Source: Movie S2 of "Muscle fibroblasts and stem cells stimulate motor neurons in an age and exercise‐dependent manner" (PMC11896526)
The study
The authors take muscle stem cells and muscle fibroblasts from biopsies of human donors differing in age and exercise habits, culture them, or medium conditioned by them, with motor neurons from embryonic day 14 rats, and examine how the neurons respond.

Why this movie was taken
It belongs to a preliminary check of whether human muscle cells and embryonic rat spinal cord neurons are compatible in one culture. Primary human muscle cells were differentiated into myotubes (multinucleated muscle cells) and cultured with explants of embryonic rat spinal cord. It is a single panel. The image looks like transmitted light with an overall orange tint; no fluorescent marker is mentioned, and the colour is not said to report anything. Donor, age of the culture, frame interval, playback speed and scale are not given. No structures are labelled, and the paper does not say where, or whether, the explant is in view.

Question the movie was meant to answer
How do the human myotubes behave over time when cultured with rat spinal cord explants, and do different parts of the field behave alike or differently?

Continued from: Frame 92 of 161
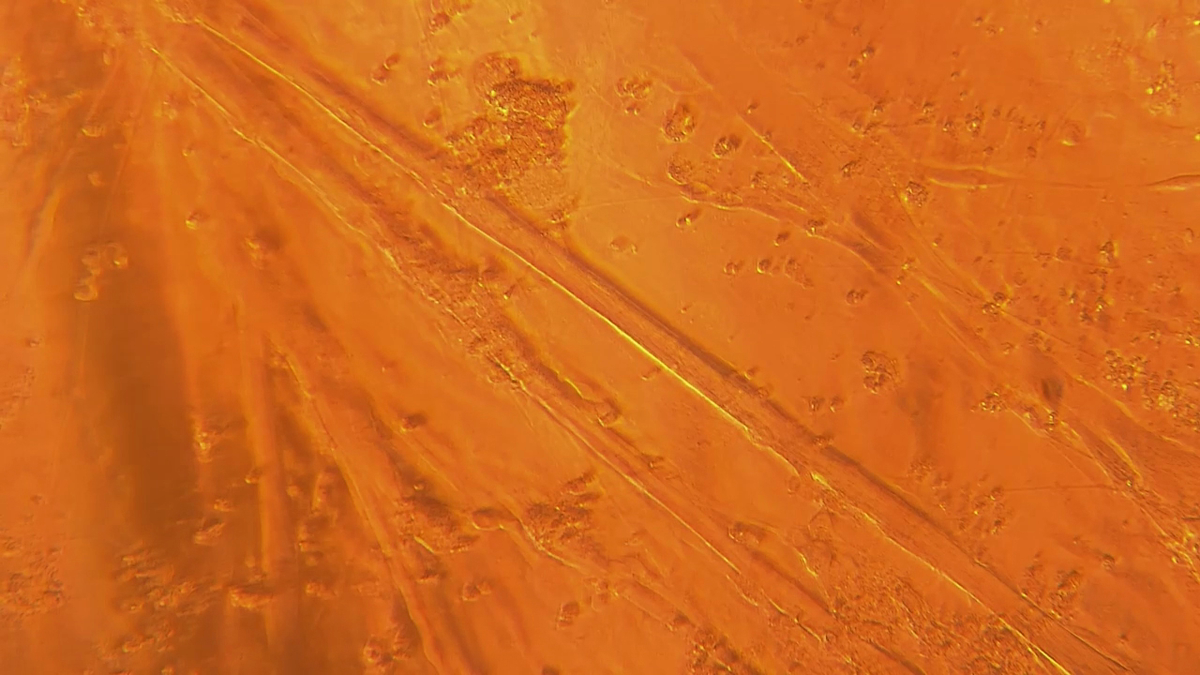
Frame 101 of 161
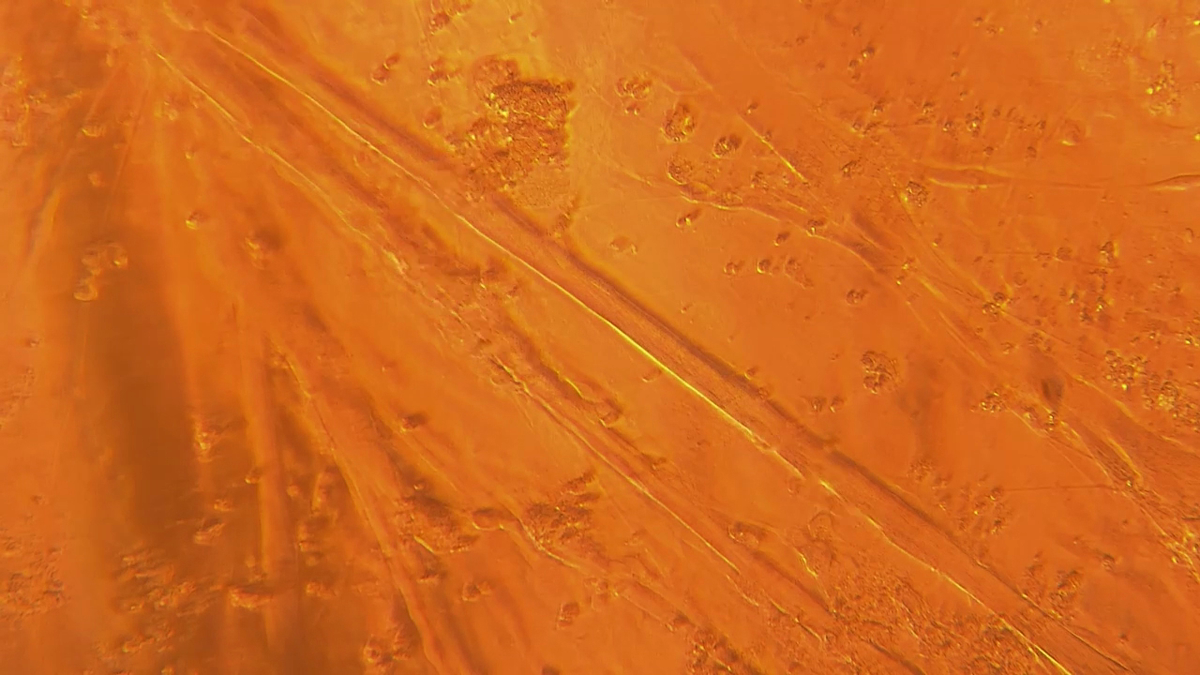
The paired myotubes rest through almost the whole interval, then start a third contraction at the current frame. Both fibres jump away from the clump end together. The larger has covered over a third of its usual travel and its partner more than half. The clump's near side shifts slightly one frame earlier, so activation probably began just before the main jump; its far edge holds.

The onset looks like the two before it in direction, speed and place, as expected if the same calcium release and the same sarcomeres are recalled each time. It also follows 38 frames after the second onset, which had come 46 frames after the first, so the pause has become somewhat shorter. Two intervals are too few to call a trend.

The thin cells and rounded bodies on the far side stay still. A motor axon firing in bursts and a muscle membrane that depolarises by itself could both give this timing.

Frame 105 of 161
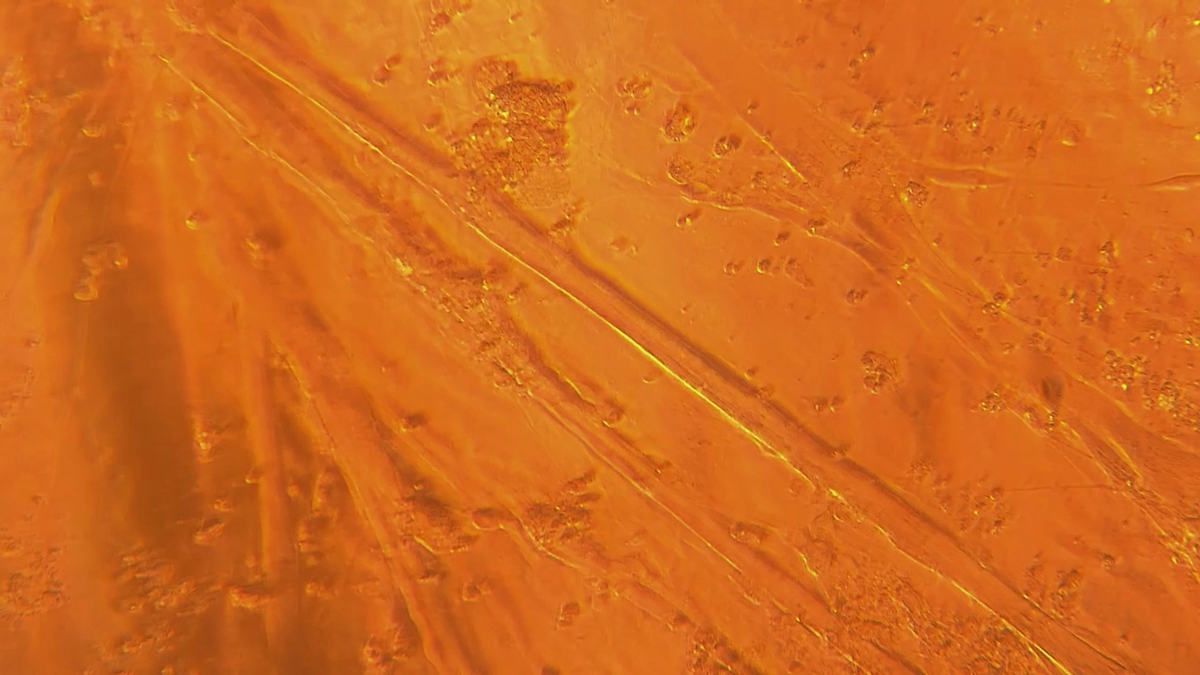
The paired myotubes carry out most of their third shortening. Both fibres slide on away from the clump end, quickly at first and then more slowly, and by the current frame they have reached full shortening. The far stretch of the larger fibre again moves far less than its kinks, so that part has become shorter. The clump's near side is dragged the same way and its far edge stays put.

The fast, decelerating rise fits crossbridges shortening sarcomeres until elastic load balances their force. It cannot be passive return: the fibres started from the position in which they had been resting. Both stop at nearly the same place as in the earlier contractions, which suggests that the limit is set by how much the sarcomeres can shorten against their attachments, or that calcium release is much the same each time.

The thin cells and rounded bodies on the far side stay still.

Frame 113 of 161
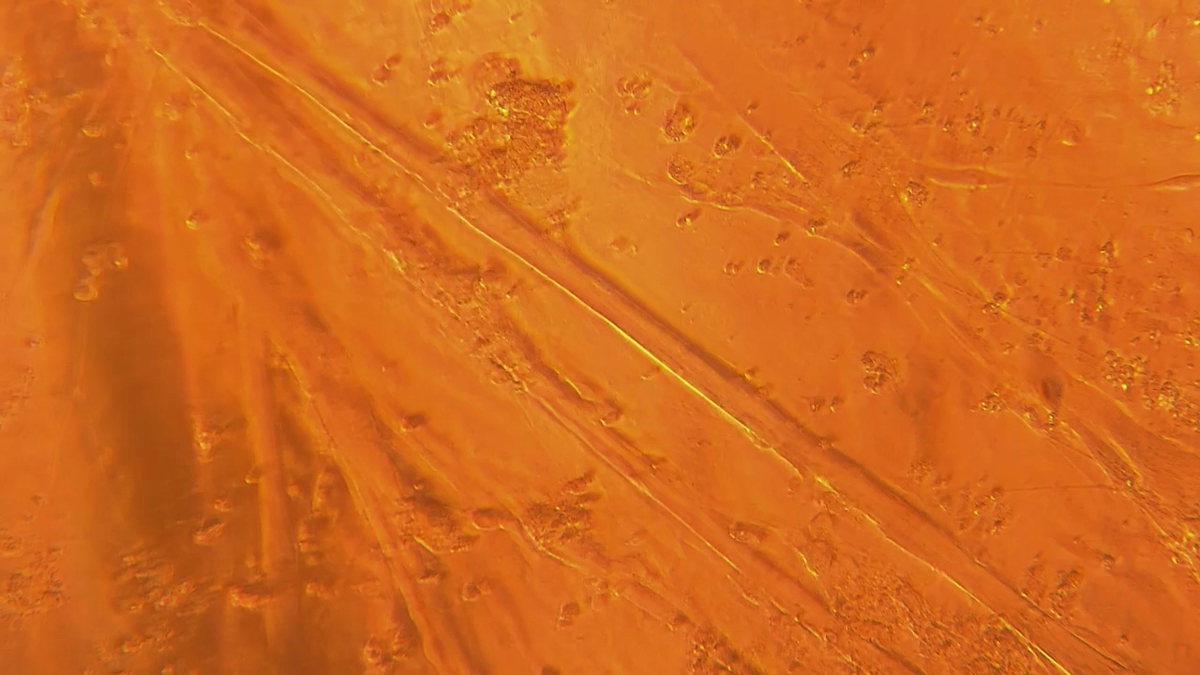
The paired myotubes hold full shortening for about the first three frames and then relax. Both slide back toward the end nearer the clump. By the current frame the larger fibre has recovered about four fifths of its travel and the second a little over half. The clump's near side returns with them, and its far edge never moves.

The return is gradual and retraces the shortening, so it is most likely elastic lengthening as SERCA lowers calcium and crossbridges detach, not another contraction. The brief plateau suggests that activation lasts somewhat longer than the shortening itself. A short train of action potentials or slow calcium removal in immature myotubes would each give that.

For the third time the larger fibre begins to lengthen ahead of its partner, by about two frames. So consistent a lag means that the two differ in calcium clearance, stiffness or friction, even though they are activated together. The thin cells and rounded bodies on the far side stay still.

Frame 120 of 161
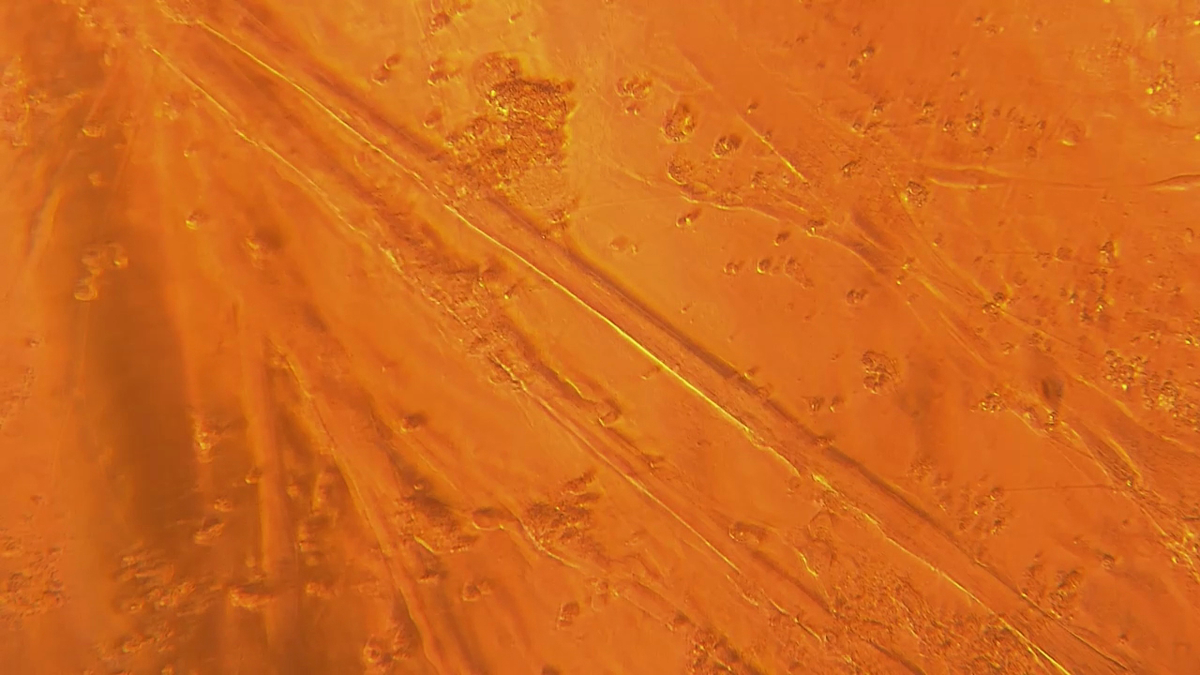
The paired myotubes complete most of what is left of their relaxation and settle. Both fibres go on creeping toward the clump end, the second further than the larger because it had more left to recover, and by the current frame they are almost still. The clump's near side holds its place.

The fibres do not quite reach the position from which this contraction began. They are therefore probably still slightly shortened, either because a little calcium remains and a few crossbridges are still cycling, or because the slow viscous part of the recoil has not run its course. These frames cannot tell the two apart.

The quiet at this end of the cycle is rest after relaxation, not a held contraction. No new activity appears in the thin cells or rounded bodies on the far side.

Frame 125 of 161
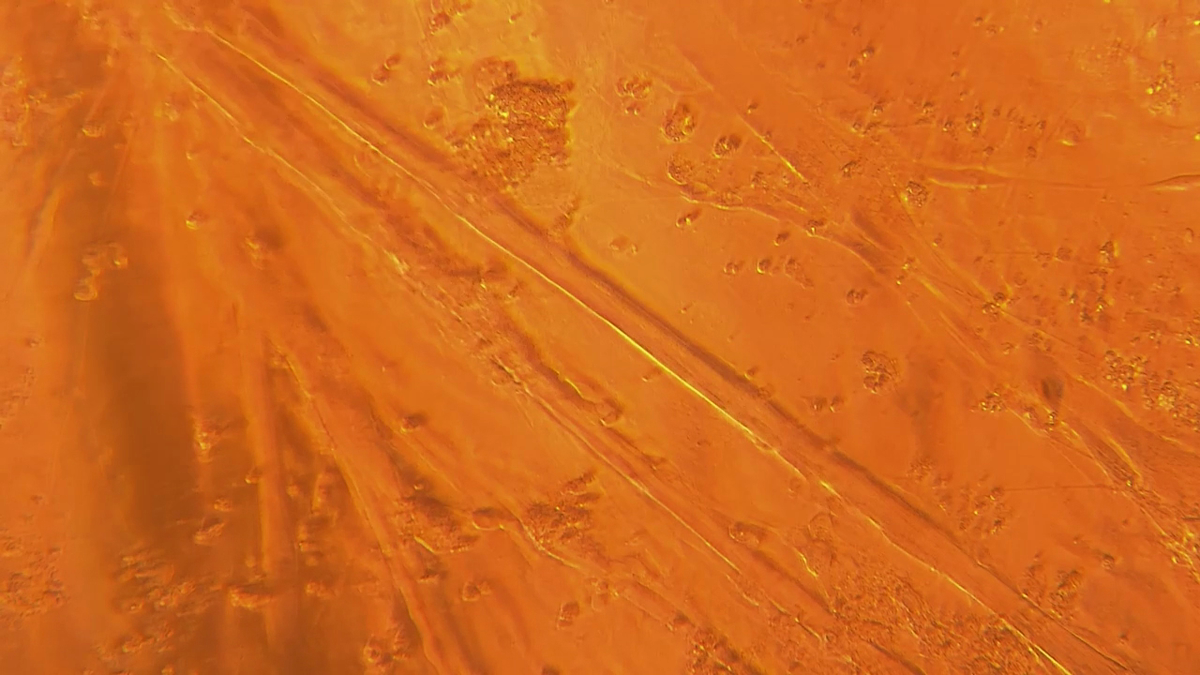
The paired myotubes rest for most of the interval and then begin a fourth contraction. The clump's near side shifts slightly one frame before, and at the current frame both fibres jump away from the clump end. The larger covers over a third of its travel and the second more than half, as in the previous onset. The clump's far edge holds.

This is active shortening and not release, since the fibres had already relaxed and were resting. It comes only 24 frames after the third onset; the two earlier intervals were 46 and 38 frames. The pauses are shortening in order, so the drive is speeding up and is not simply irregular. A motor neuron firing faster or a muscle membrane drifting closer to threshold could both do this.

Because the pause was short, the fibres start from a position still shortened by about a fifth of the peak excursion. The thin cells and rounded bodies on the far side stay still.

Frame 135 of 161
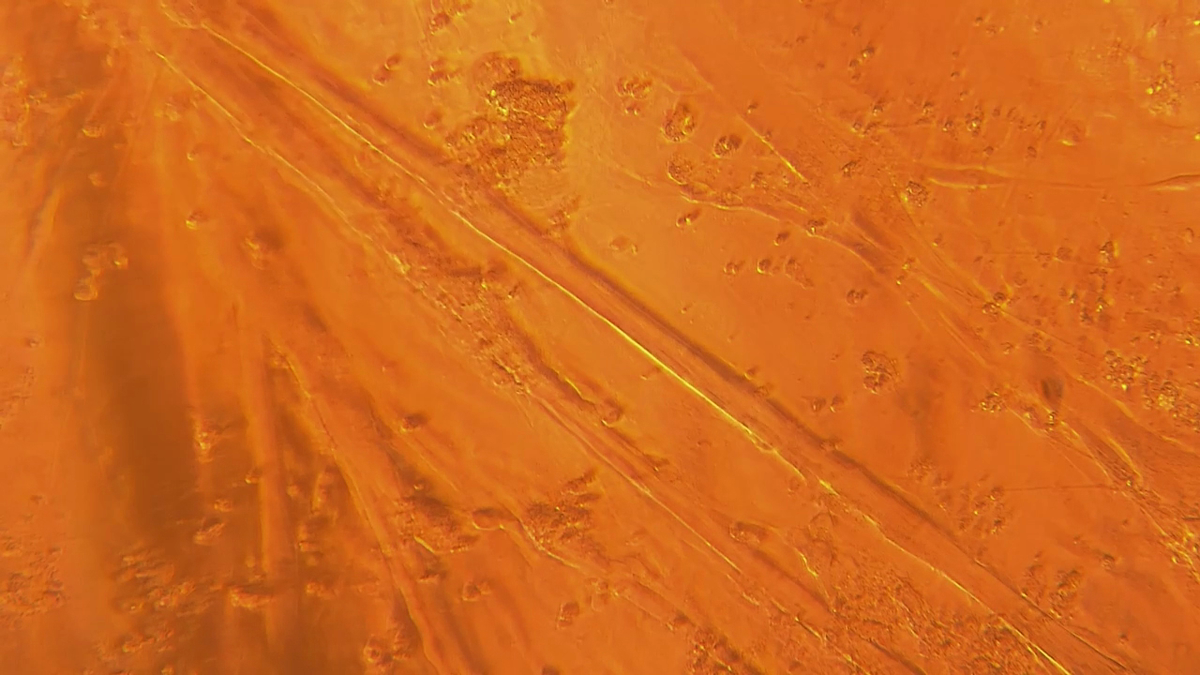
The paired myotubes complete their fourth contraction and are now relaxing. They slide on away from the clump end to full shortening by the middle of the interval, hold it for a frame or two, and then return toward the clump end. By the current frame the larger fibre has recovered about two thirds of its travel and the second just over a third. The clump's near side is already back in place, and its far edge holds.

The fibres reach slightly further than before even though they started from a less relaxed position, so the distance actually travelled is smaller. The sarcomeres probably shorten to nearly the same final length each time, set by their load, while the starting length depends on how far they had relaxed.

The larger fibre once more lengthens first. The thin cells and rounded bodies on the far side stay still, so the quicker pace has not recruited any other cell in view.

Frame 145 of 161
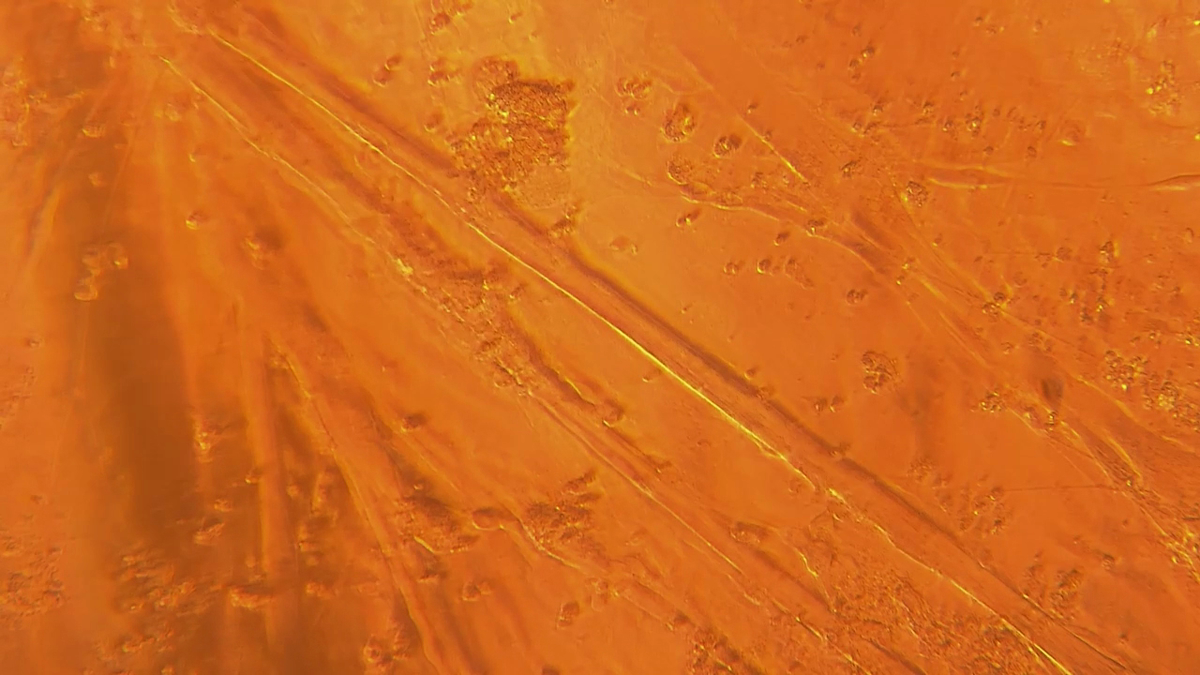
The paired myotubes finish relaxing from their fourth contraction, pause only briefly, and contract a fifth time. In the first half of the interval both fibres slide toward the clump end and settle. A few frames before the current one they jump away from it, and they are now close to full shortening. The clump's near side is dragged along again while its far edge holds.

This onset follows the last by only 17 frames, after intervals of 46, 38 and 24, so the contractions are coming steadily faster. The fibres do not have time to lengthen fully in between: at the new onset the larger is still shortened by about a quarter of its peak excursion and the second by about a third. Incomplete relaxation between contractions is what begins to fuse twitches in muscle generally, when calcium is not cleared or recoil is not complete before the next burst.

Faster firing could come from a motor neuron burst or from rising excitability of the muscle membrane. The thin cells and rounded bodies on the far side stay still.

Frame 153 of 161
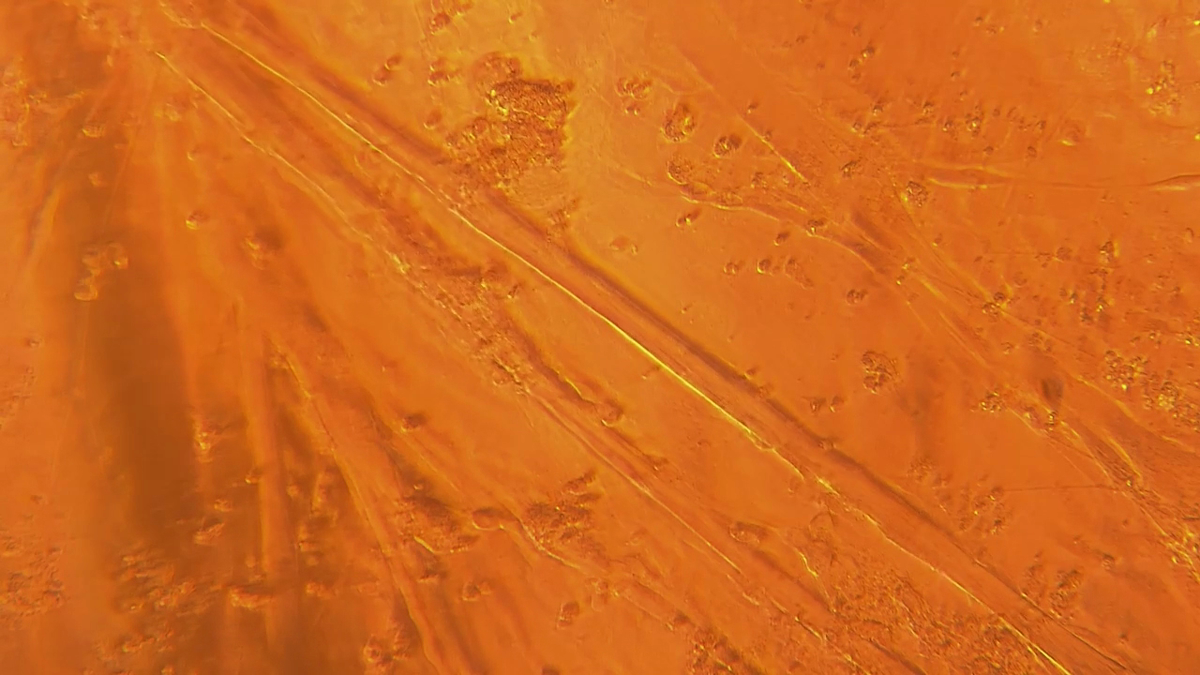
The paired myotubes hold the peak of their fifth contraction for about half the interval and then relax. Both fibres return toward the clump end. By the current frame the larger has recovered about four fifths of its travel and the second half. The clump's near side is carried back to its resting place, and the debris between it and the larger fibre shifts with it.

This is lengthening as crossbridges detach, so the larger fibre's greater movement means that it relaxes sooner and not that it is the main driver. The same order has followed every contraction so far. It points to a lasting difference between the fibres, in calcium clearance, stiffness or attached material.

The peak is as far along as in earlier contractions, so five contractions at a quickening pace have not visibly weakened the final shortening. The distance travelled is smaller, mostly because the fibres started from a less relaxed position. The thin cells and rounded bodies on the far side stay still.

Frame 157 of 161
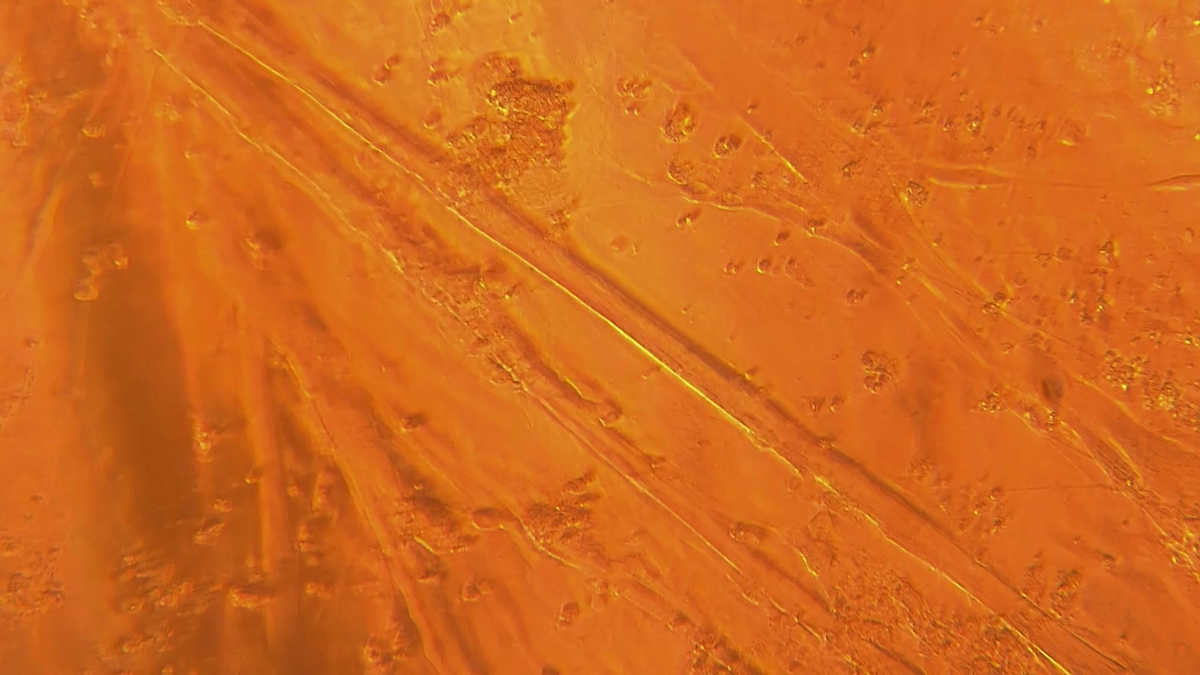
The paired myotubes go on relaxing. Both slide a little further toward the clump end, and now the second fibre covers the greater distance while the larger has nearly stopped. The clump's near side is at its resting place and no longer moves appreciably.

This is the slow tail of lengthening, with the partner catching up after its later start. If one fibre were only being dragged, it should stop with the other; that it continues alone for a few frames favours separate relaxation in each. Late dragging through stretchy attached material could still give a similar lag.

Elastic recoil slowed by friction, or the last crossbridges detaching as calcium falls, would each produce such creep. The thin cells and rounded bodies on the far side stay still, so the activity remains local.

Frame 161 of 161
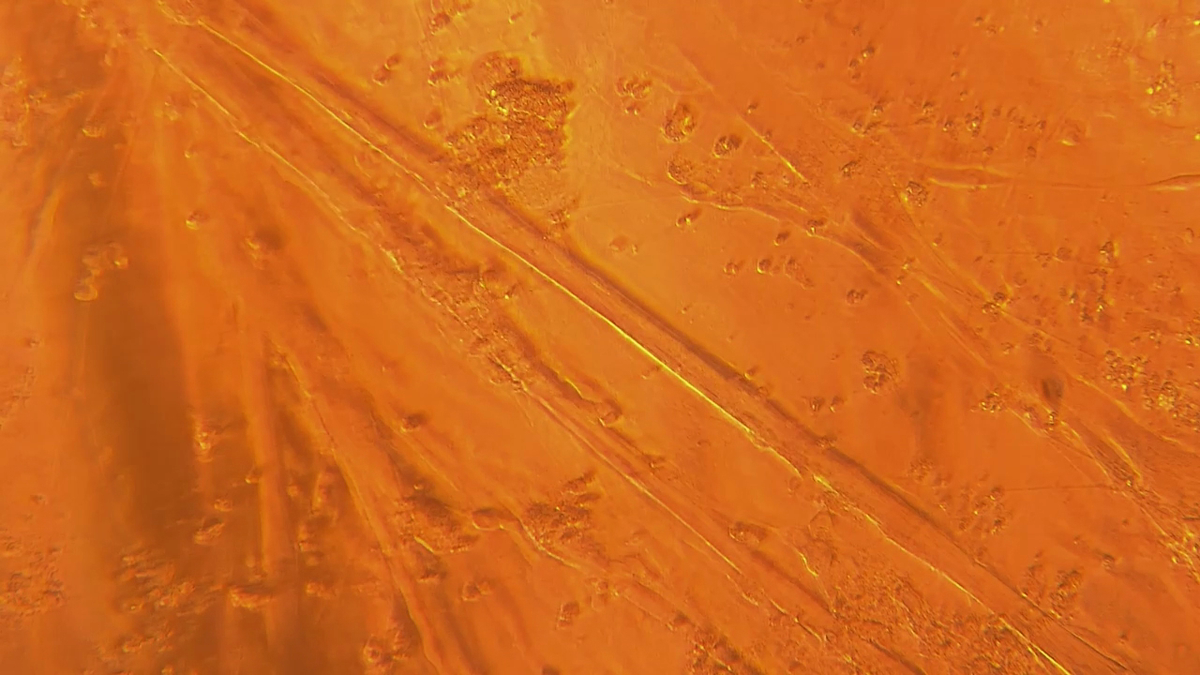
The paired myotubes come almost to rest after their fifth contraction, still creeping slightly toward the clump end. They have not fully returned: compared with the first frame, the larger fibre is still shortened by about a quarter of its peak excursion and the second by about a third, much as they were just before that contraction. Residual crossbridge tension, slow viscous recoil or slipped attachments could each leave such an offset. No sixth contraction has begun, although 19 frames have passed since the last onset, against 17 between the last two, so the quickening has not continued.

Across the whole movie, this pair contracts five times. Each cycle is a fast slide away from the clump end, a short hold and a slower return, while the thin cells, the rounded bodies on the far side and the clump's far edge stay still. The field does not behave alike.

These human myotubes therefore have working contractile machinery in the co-culture. In other work, primary human myotubes usually contract only when innervated or stimulated [PMC6151842], which makes rat motor input the likelier trigger. This movie does not show it: no axon contact can be identified and no nerve block is applied.

